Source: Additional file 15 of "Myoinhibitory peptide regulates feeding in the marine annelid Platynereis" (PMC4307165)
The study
The authors map where myoinhibitory peptide (MIP) is expressed in larvae and juveniles, then add synthetic MIP to the seawater or knock MIP down with morpholinos, and ask whether this changes feeding, digestive-tract activity and growth.

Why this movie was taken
It illustrates the kind of digestive-system activity scored in the peptide-soaking experiments. It shows one postlarva at 6.5 days post fertilization, in dorsal view with the head to the right. Single panel, greyscale transmitted light, apparently differential interference contrast; no fluorescent marker is visible. At about this age the animal has a through gut: a foregut with a muscular pharynx and jaws, a broad midgut, and a short, narrow hindgut. The caption does not say whether this animal was given MIP or was a control. Frame interval and scale are not stated for this file, and no clock or scale bar is printed.

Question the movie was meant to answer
What movements, if any, can be seen in the digestive tract of a living postlarva, where along the body, and how often?

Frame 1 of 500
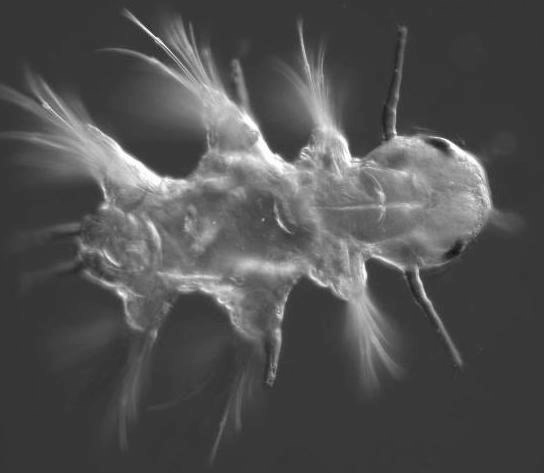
This is a three-segmented *Platynereis* postlarva whose through gut runs from the head to the tail-end pygidium, with three pairs of bristle-bearing parapodia along the trunk. Behind the eyes lies the foregut, where a straight midline seam probably marks the closed lumen or the meeting of the pharynx's two muscular halves. The broad midgut fills most of the trunk; curved edges at its front and rear probably mark its junctions with the foregut and the short hindgut. Pale granular material in its middle could be yolk remnants, ingested matter or folded gut wall.

In animals with such a gut, visceral muscle mixes and propels the contents while cilia can move fluid and particles, and local neurons and peptide-releasing cells adjust the rhythm. MIP is a candidate regulator: in insects, related peptides inhibit gut muscle, whereas in *Platynereis* larvae MIP is known to trigger settlement. The study asks whether it also alters gut activity and feeding here.

At this moment the animal lies extended with parapodia and chaetae spread, and no constriction clearly pinches the midgut. One frame cannot tell a resting gut from one between contractions, so this is only the reference shape, and the treatment is unknown.

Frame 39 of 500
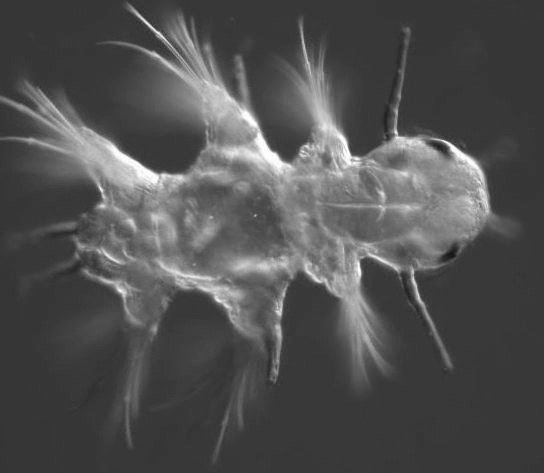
The gut is moving at both ends of the midgut while the foregut stays still, which suggests local visceral muscle activity. At the rear, around the hindgut junction, the smooth rounded outline breaks up early into several folds, as if the wall is crumpling or narrowing. At the front, the curved edge then thins and vanishes from about frame 20, and the midgut's dark forward margin draws back toward the tail, leaving a wider pale band behind the pharynx. A speck near that margin ends slightly farther back, so wall or contents probably moved with it.

The pharyngeal seam, eyes and anterior parapodia barely shift, so whole-body shortening is unlikely to explain this; local tilting out of focus could contribute. Late in the interval one rearmost parapodium swings its chaetae, a separate body-wall movement. The rear changes first, but no travelling wave is visible between the two ends.

The front curve is not a fixed border, because it disappears as the wall draws in. It may be a transient fold of the midgut wall, or the foregut-midgut boundary seen only while the lumen is full; calcium imaging in the same study places a sphincter at that boundary, just behind the pharynx.

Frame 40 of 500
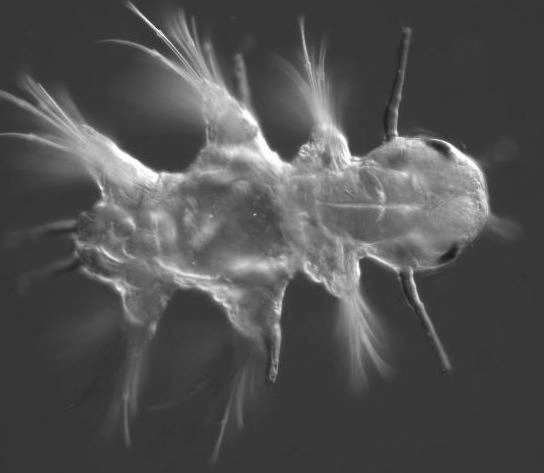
The gut holds its shape over this single-frame step, while the last trunk segment continues the parapodial movement noted earlier. The chaetal fan of one rearmost parapodium swings slightly outward and forward, and its long bristles shift together while the base of the lobe stays almost in place. Muscles attached to the chaetal sacs and aciculae (the stiff internal supporting rods) probably reposition the bundle; passive bending alone would not readily shift all the bristles together.

The folds around the hindgut junction, the pale material in the midgut and its bright specks keep nearly the same positions, and the pharyngeal seam is unchanged. The parapodium therefore moves without visibly deforming the gut beside it, which supports treating it as body-wall activity, separate from the gut movement. The folded rear state persists for now, but one step cannot show whether the gut muscle is holding tension or the wall is simply resting in that shape.

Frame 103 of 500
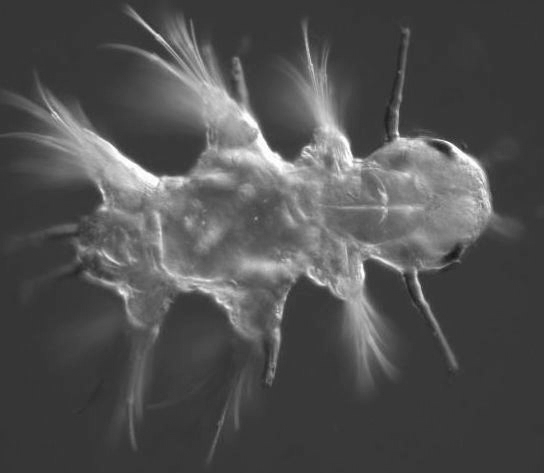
The midgut fills and then empties its rear end, in step with an opposite movement of its front wall. The folds at the hindgut junction crumple a little farther forward to about frame 58 and then smooth out. Meanwhile the front wall, already drawn in, tightens further until about frame 82, and the rear border bulges tailward into a rounded end. Around frames 80-87 the rear border moves back toward the head and sharpens into a straight transverse ridge, and the front wall lets go over frames 85-91, so the front lumen widens again. Circular muscle in the front wall probably pushed fluid into a relaxing rear, and muscle near the hindgut junction then probably tightened and returned it, although wall tilting into focus could add to the ridge's sharpness.

A speck in the forward midgut shifts tailward during the bulge and then returns toward the head. Wall or contents are therefore being displaced to and fro, which suits mixing better than one-way propulsion; no material is seen entering the hindgut. Curved folds lie across the reopened front at the end, while the rear ridge persists. The pharynx stays closed and nearly still, and the trunk outline is steady, which argues against body-wall squeezing as the cause.

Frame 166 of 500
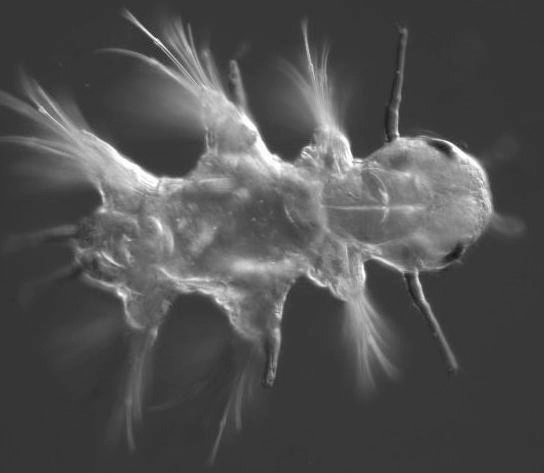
The midgut sends a constriction from its rear end toward the head, a peristalsis-like wave that crosses the whole chamber. The rear ridge breaks up and gathers into a narrowing between the third and second parapodia by about frame 118. The narrowing crosses the pale central material around frames 120-124 and passes the second parapodia at 126-128. It reaches the front wall by about frame 131. Circular muscle probably contracts in sequence and relaxes behind the wave, because the rear reopens from frame 120 as a smooth rounded space and ends as a dome. By frame 134 the front wall is drawn in and the midgut is a compact oval.

The front holds this squeeze until about frame 144 and then releases within a few frames. As it does, a ring-like fold bulges forward at the hindgut junction and dark lumen spreads to the pharynx again. The two ends therefore change in opposite senses, as expected if fluid moves within a closed chamber. In older *Platynereis* juveniles, gut waves persist when neurotransmission is blocked and depend on gap junctions (PMC5167519), so the muscle itself may carry this one.

One rearmost parapodium swings headward as the rear tightens and the trunk wall dips beside the wave, so body-wall muscle may contribute. The pharynx stays still, and nothing visibly leaves through the hindgut.

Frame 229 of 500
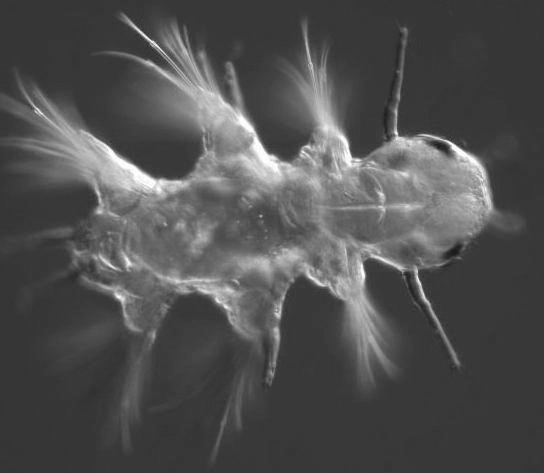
The midgut sends a second constriction from its rear end toward the head, slower than the first. From about frame 167 the ring-like fold at the hindgut junction gives way to a crumpled narrowing between the third and second parapodia, which crowds the dark lumen into the front half. The narrowing lingers there until about frame 197, while the rear begins to reopen behind it. It then advances past the second parapodia and reaches the front by about frame 215. Circular muscle probably contracts in sequence here, relaxing first at the rear.

A domed fold returns at the hindgut junction from about frame 200. It flattens within a few frames, around frame 218, as the front wall draws tailward and the midgut fills its rear again. That front squeeze follows directly from the advancing narrowing, so it is probably the wave arriving. It lasts only about ten frames, and by the end the front is refilling.

The trunk wall dips in slightly as the constriction passes, so body-wall muscle could contribute. The pharynx stays still, and no material visibly leaves through the hindgut, so mixing remains the likelier function.

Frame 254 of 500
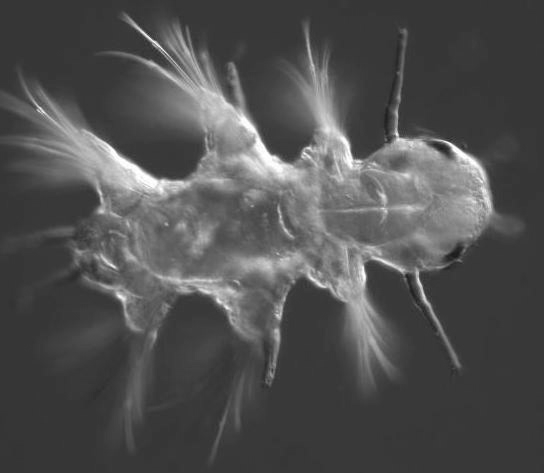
The midgut enters a quieter phase after the headward constriction: its front refills and the wall there settles into a single fold. Faint curved lines just behind the pharynx sharpen into one crescent across the front of the lumen within about a dozen frames, and the crescent then holds its place for the rest of the interval. A band of circular muscle may be keeping tension there, or the refilled wall may simply be buckling against the tissue behind the pharynx; tilting into focus could also sharpen the edge.

The folds at the hindgut junction persist at first and soften only toward the end, so the rear wall is probably just starting to relax. The central pale material and side walls barely move, and no constriction crosses the middle, so the gut's activity looks intermittent. A similar front curve was present in the first frame, supporting a recurrent, transient fold. The pharynx remains still.

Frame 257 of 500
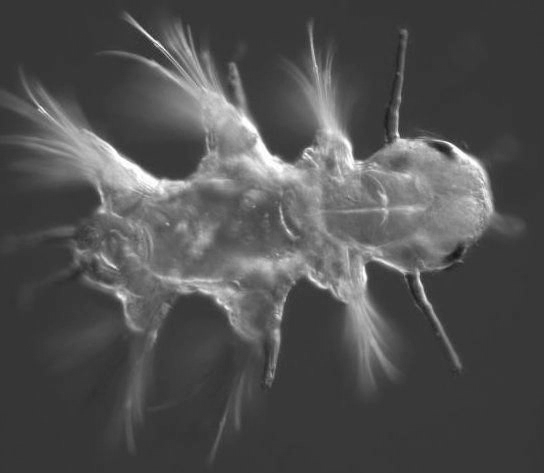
The rear midgut begins to tighten again, ending the brief softening I described last time. Its rather smooth rear border, just ahead of the hindgut junction, first wrinkles and then, over three frames, gathers into closely spaced curved folds lying across the gut. Circular muscle there is probably starting a new contraction, although wall tilting into focus could sharpen the folds.

The activity is still local: the front crescent holds its place, and the bright specks and central pale material scarcely move, so little content has been displaced and no constriction has set off toward the head. A start at the rear, with the front unchanged, fits the headward sequence seen earlier, but whether this fold will travel is unknown.

One first-segment parapodium also swings its chaetae slightly headward in a single frame and keeps them there. The neighbouring gut and the pharynx stay still, so this is probably a separate body-wall movement by the chaetal muscles.

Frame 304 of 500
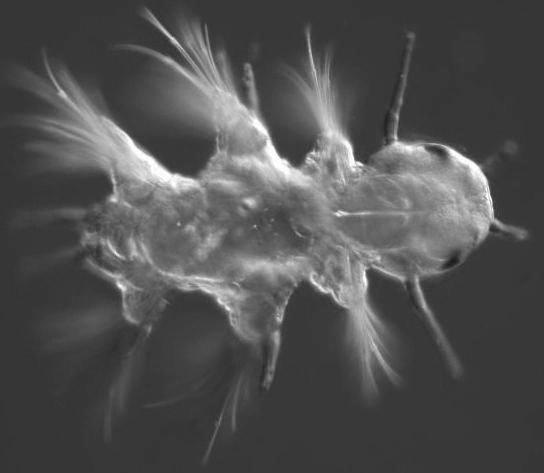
The rear contraction stays local this time, and a squeeze from the front then refills the rear midgut. The folds at the hindgut junction first merge into one smooth dome, convex toward the head, which holds for roughly twenty frames while the side walls and central pale material barely move. Ring muscle is probably keeping the junction shut, so the fold seen starting last time did not become a headward wave. The front crescent then fades as the front wall draws slightly tailward, and the dome breaks into soft folds as the rear border moves back. Fluid pushed rearward probably flattens it, perhaps helped by relaxation; the front lumen partly reopens soon after.

At the end the whole animal moves: its tail and rear parapodia shift headward, the pharyngeal seam shifts, and the head antennae come into focus. Body-wall muscle has probably shortened the trunk and pitched the head, so the final changes in gut outline partly reflect tilt. The seam stays closed, giving no sign of swallowing.

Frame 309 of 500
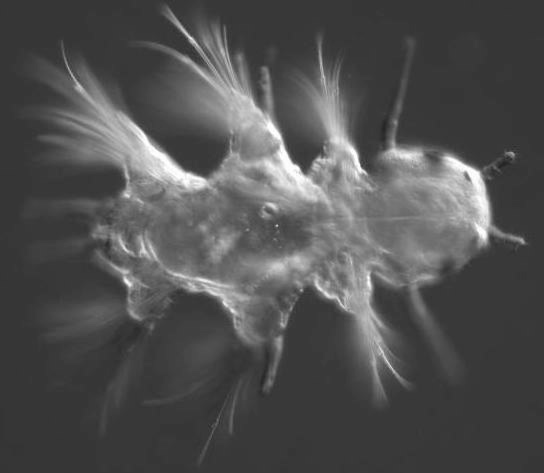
The postlarva continues the whole-body movement that began in the previous interval, drawing its trunk toward the head. The tail and the parapodia along one flank shift steadily headward over the five frames, while the head tip stays nearly in place and the opposite flank moves much less. Longitudinal body-wall muscle is probably shortening the trunk unequally, with some roll. The head pitches at the same time: its antennae and extra eyespots near its front come into focus while the longer cirri blur.

The front crescent in the midgut vanishes at the first step, but the folds at the hindgut junction travel headward with the tail and keep their shape, so I see no new rear contraction. Specks in the front lumen move slightly headward, then tailward, although the flank beside them keeps advancing. Shortening may be pushing contents backward, but tilt between depths could also do this. The pharyngeal seam thins and fades, probably through loss of focus, so it no longer reliably shows whether the pharynx is closed.

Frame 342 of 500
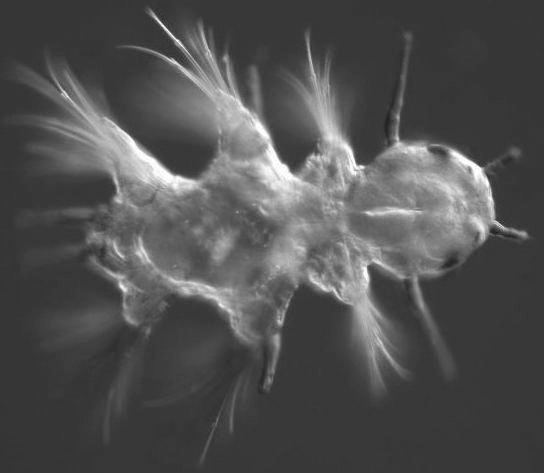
The foregut shows its first sign of activity. The rear part of the pharyngeal seam begins to part by about frame 321, widens into a lens that is clearest at frames 328-333, and closes to a straight line over frames 334-337; it is slightly thicker again at the end. Radial muscle probably opened the lumen before it closed again. The lens appears while the antennae are still in focus, although the head is levelling over the later frames, so a change of focus could still exaggerate it. No particle is seen passing, so swallowing is not shown.

The trunk only partly re-extends: the tail and parapodia slip back tailward from about frame 325, but much of this is the whole animal sliding and turning back, and the trunk regains only about a third of its lost length. Longitudinal body-wall muscle is probably relaxing slowly. Meanwhile the midgut's dark front lumen shrinks tailward and a pale band widens behind the pharynx, probably another front squeeze, partly confounded by tilt. The specks move tailward about as far as the flank, so little net transport is evident. The rear folds persist, merging into one curved ridge only at the end, so the junction probably remains contracted.

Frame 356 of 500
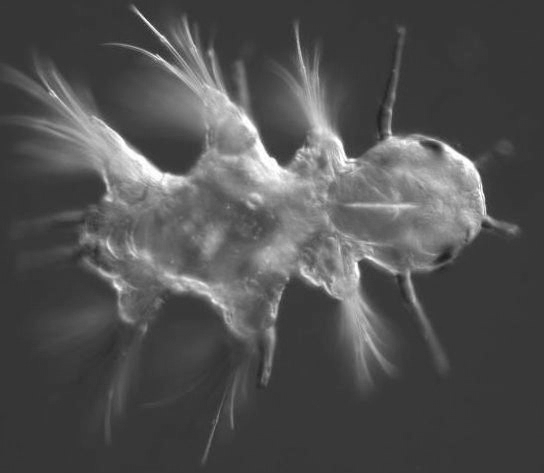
The pharynx opens and closes a second time. The rear part of its midline seam widens at frames 342-344, forms a clear lens that stays open to about frame 352, and is a straight line again by frame 354, so closing is quick. Radial muscle probably pulls the walls apart, and circular muscle or elastic recoil shuts them; the anterior foregut muscle of *Platynereis* is striated, unlike the smooth muscle of the midgut (PMC5167519), which would suit such a fast movement. The eyes keep nearly the same view while one antenna goes out of focus and stays blurred, so a change of focus alone would not readily give this opening and closing. I therefore now favour real pharyngeal movement in the previous interval too, with the two openings beginning about 22 frames apart. No particle passes, so swallowing remains unproven.

The midgut does not visibly answer: its front stays drawn back behind the pale band, and its specks travel with the whole animal as it slides slightly tailward. At the hindgut junction, the single ridge breaks into several parallel folds, probably reflecting continued local contraction, though slight tilt could also separate them.

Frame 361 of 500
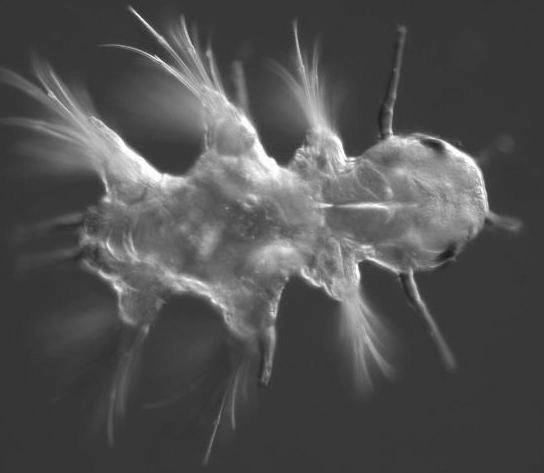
The front midgut starts to give way after its long squeeze, and the foregut's midline passage shows up as continuous almost to the midgut. Along one flank the pale band behind the pharynx thins from about frame 357 as dark lumen edges forward, and the pale patch beside it becomes rounder and sharper where the lumen now outlines it. Circular muscle in the front wall is probably beginning to relax, though only on part of its circumference in this view.

A short, bright line appears behind the pharyngeal seam by frame 358 and persists, crossing the rounded rear border of the pharynx into the pale band. It is probably the closed or barely open passage joining pharynx and midgut, but the seam itself stays thin, so this is not a third lens-like opening, and nothing is seen moving through.

Oblique lines in one half of the pharynx and a small curved edge across the seam sharpen with the new line; these could be muscle or lining folds. The head also edges forward while the trunk slips slightly tailward, so slight body elongation or tilt may simply bring them into focus. The hindgut-junction folds hold their shape, so no new rear wave has started.

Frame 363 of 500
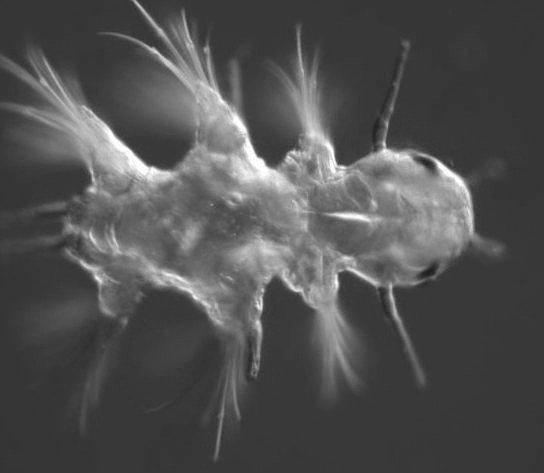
The postlarva swings as an almost rigid body, so this is movement of the whole animal rather than gut activity. Its head and trunk slide tailward together while the whole body turns by about 3 degrees in two frames. Body length and parapodial posture barely change, unlike the earlier trunk shortening. Much of the animal goes briefly out of focus, so it probably also shifted in depth. A push by parapodia or chaetae hidden from view, ciliary beating, or a disturbance of the preparation could cause such an abrupt movement; none can be seen here.

The pharyngeal seam looks like a shorter, tapered spindle, while the line joining it to the midgut fades. Its width stays about the same, however, so this is better read as the effect of turning and tilt on the closed seam than as a third opening.

The rounded lateral patch in the front midgut loses its sharp edge as that flank defocuses, so this step cannot show whether the front wall is still relaxing. The hindgut-junction folds ride along unchanged, giving no sign of a new rear contraction.

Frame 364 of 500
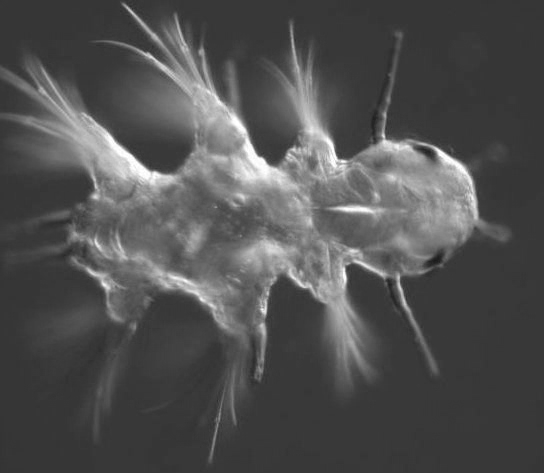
The postlarva swings back, again as one nearly rigid body, so this step is mostly whole-animal movement. The head returns sideways by a couple of degrees, undoing most of the turn just made. One flank's parapodia shift tailward and the other's headward, and the tail swings the opposite way to the head. Body length and parapodial posture barely change, and the chaetae pivot with their lobes. So prompt a recoil suggests a brief push or disturbance, with the body settling back, rather than steady turning by ciliary beating or water flow; unequal pushing by parapodia out of focus remains possible.

The pharyngeal seam keeps its bright spindle shape as it turns with the head. It has not widened, so there is no evidence of a third opening.

The midgut specks and hindgut-junction folds turn with the trunk and hold their arrangement, giving no sign of a new contraction or transport of contents.

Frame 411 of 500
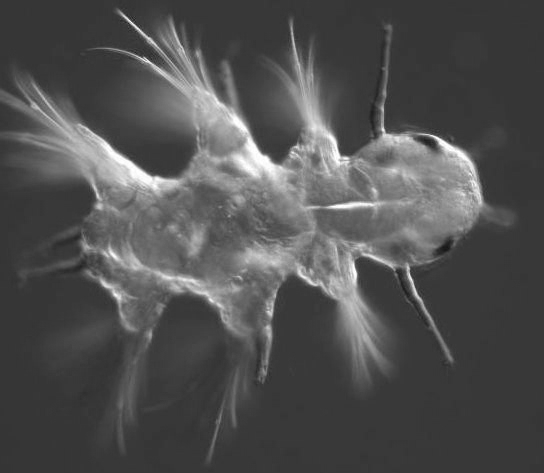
The front midgut relaxes, slowly tightens again and then lets go abruptly, while the pharynx stays nearly static. Dark lumen spreads forward to press against the rear of the pharynx around frames 366-376. A pale band of drawn-in wall then rebuilds between them, growing until about frame 405. Over frames 408-411 it gives way within about four frames, and by frame 411 the lumen reaches the pharynx as a broad, rounded end with a finely wrinkled wall. Circular muscle in the front wall probably contracted gradually over some 30 frames and then released quickly. The folds at the hindgut junction persist and only look softer and fewer at the end, so a new rear squeeze is not evident as the driver. The trunk turns slightly late on and the tail cirri sharpen, so tilt may exaggerate the final change.

The pharyngeal seam keeps its narrow spindle shape throughout, while its thin rear extension comes and goes and finally meets the midgut. There is thus no third opening, and the two earlier openings did not become a regular rhythm. No particle passes, so swallowing remains unproven.

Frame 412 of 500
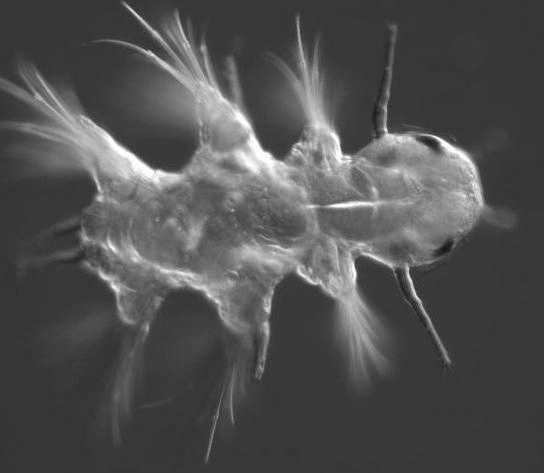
The postlarva turns slightly as one rigid body over this single step, and the gut inside it holds its state. One flank's parapodia and chaetae shift headward, the opposite flank's shift tailward and the tail swings sideways, while the head stays nearly in place. Body length and parapodial posture do not change, and the body turns by about 1.5 degrees against the slow turn of the previous interval, so this is a brief reverse swing rather than its continuation or a trunk contraction. Ciliary beating, water flow or a push by hidden parapodia could cause it, although none is visible.

The midgut's specks and pale central material move about as far as the neighbouring body wall, so no separate transport of contents is evident. The front lumen still reaches the pharynx, which suggests that the refilled front wall has not yet begun another squeeze. Several parallel folds remain at the hindgut junction, so its apparent softening last time should not be read as full relaxation. The pharyngeal seam keeps its spindle shape, giving no sign of an opening.

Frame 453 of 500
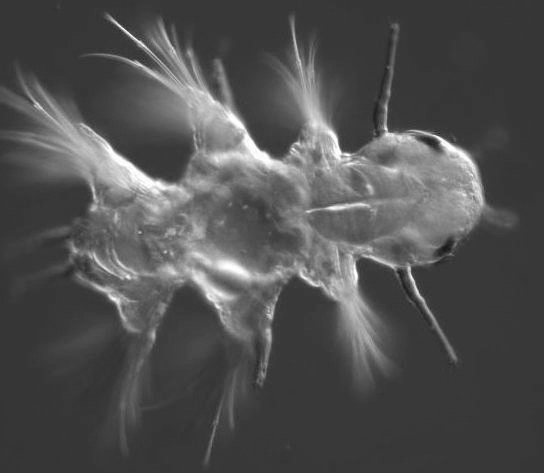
The midgut sends a third headward constriction from its rear, slower than the two before and less far-reaching so far. A transverse ridge appears at its rear border by about frame 417 and breaks up by about frame 421. From about frame 430 the wall ahead of it crumples and narrows between the third and second parapodia, and the fine folds then spread into the pale central material. The narrowing lingers there instead of running on to the front. The front wall draws in a little around frames 419-432 and then widens again as the dark lumen is crowded into the front half. Circular muscle probably tightens in sequence at the rear, displacing fluid forward.

By frame 453 a smoother, darker space lies behind the crumpled zone, suggesting that the rear is starting to refill, while folds at the hindgut junction stay sharp. The trunk wall dips in beside the constriction as the tail slips tailward, so body-wall muscle or slight tilt may add to it.

The pale material crumples with the wall, so it is probably at least partly folded gut wall. The pharyngeal seam stays narrow and nothing visibly leaves the hindgut, which again favours mixing. Headward waves recur, but at very uneven intervals.

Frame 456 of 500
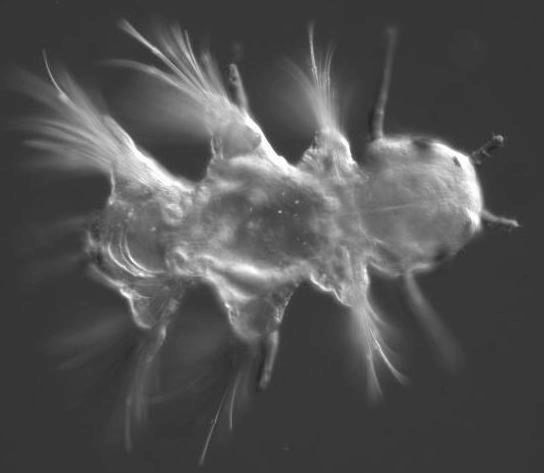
The postlarva draws its trunk toward the head while the head pitches, a second bout of the movement seen around frames 304–309. The tail and all the parapodia advance together while the head tip stays put. Within two frames the antennae come into focus as the lateral cirri blur. Longitudinal body-wall muscle probably shortens the trunk. The pharyngeal seam thins and fades as the head tips, so this is not evidence of closing.

The midgut meanwhile seems to relax behind its headward constriction. The smooth rear space widens forward, and the crumpled zone loses its fine folds, leaving rounded bulges on both flanks between the third and second parapodia. Ring muscle there may be releasing, although the tilt could also hide the folds.

Front specks appear to move headward farther than the flank, perhaps as contents are pushed forward, but some may simply be entering focus. The rear speck and the hindgut-junction folds travel with the body, giving no sign of a new rear contraction or outflow.

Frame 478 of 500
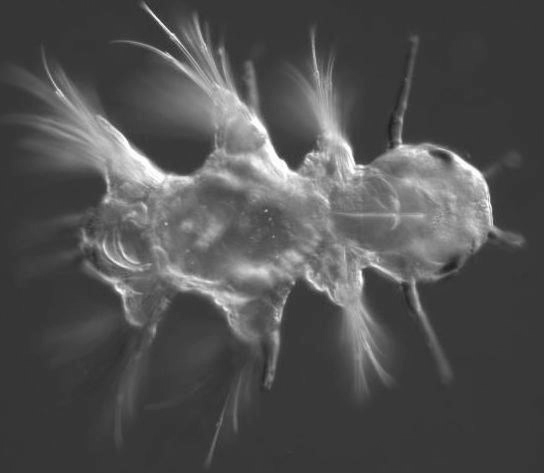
The midgut begins the return stroke after its headward constriction: the front wall tightens and the rear half refills. A jagged fold forms across the front of the lumen by about frame 460, with a pale collar of drawn-in wall between it and the pharynx, and persists to frame 474. The crumpled zone between the third and second parapodia stays narrow until about frame 471, then opens out within a few frames; its bulges flatten, and dark lumen fills the space by frame 478. The constriction therefore seems to relax in place, with no sign that it travelled on to the front. Front circular muscle probably squeezes fluid back as the rear muscle relaxes.

The front specks drift steadily tailward while the neighbouring second parapodia edge slightly headward, so contents or inner wall move relative to the body, better evidence for to-and-fro mixing than earlier shifts. The hindgut-junction folds stay sharp, and nothing visibly leaves.

The head levels and the trunk lengthens slightly, probably as longitudinal muscle relaxes. This brings the pharyngeal seam and a curved line crossing it back into focus; the seam stays narrow, giving no sign of swallowing.

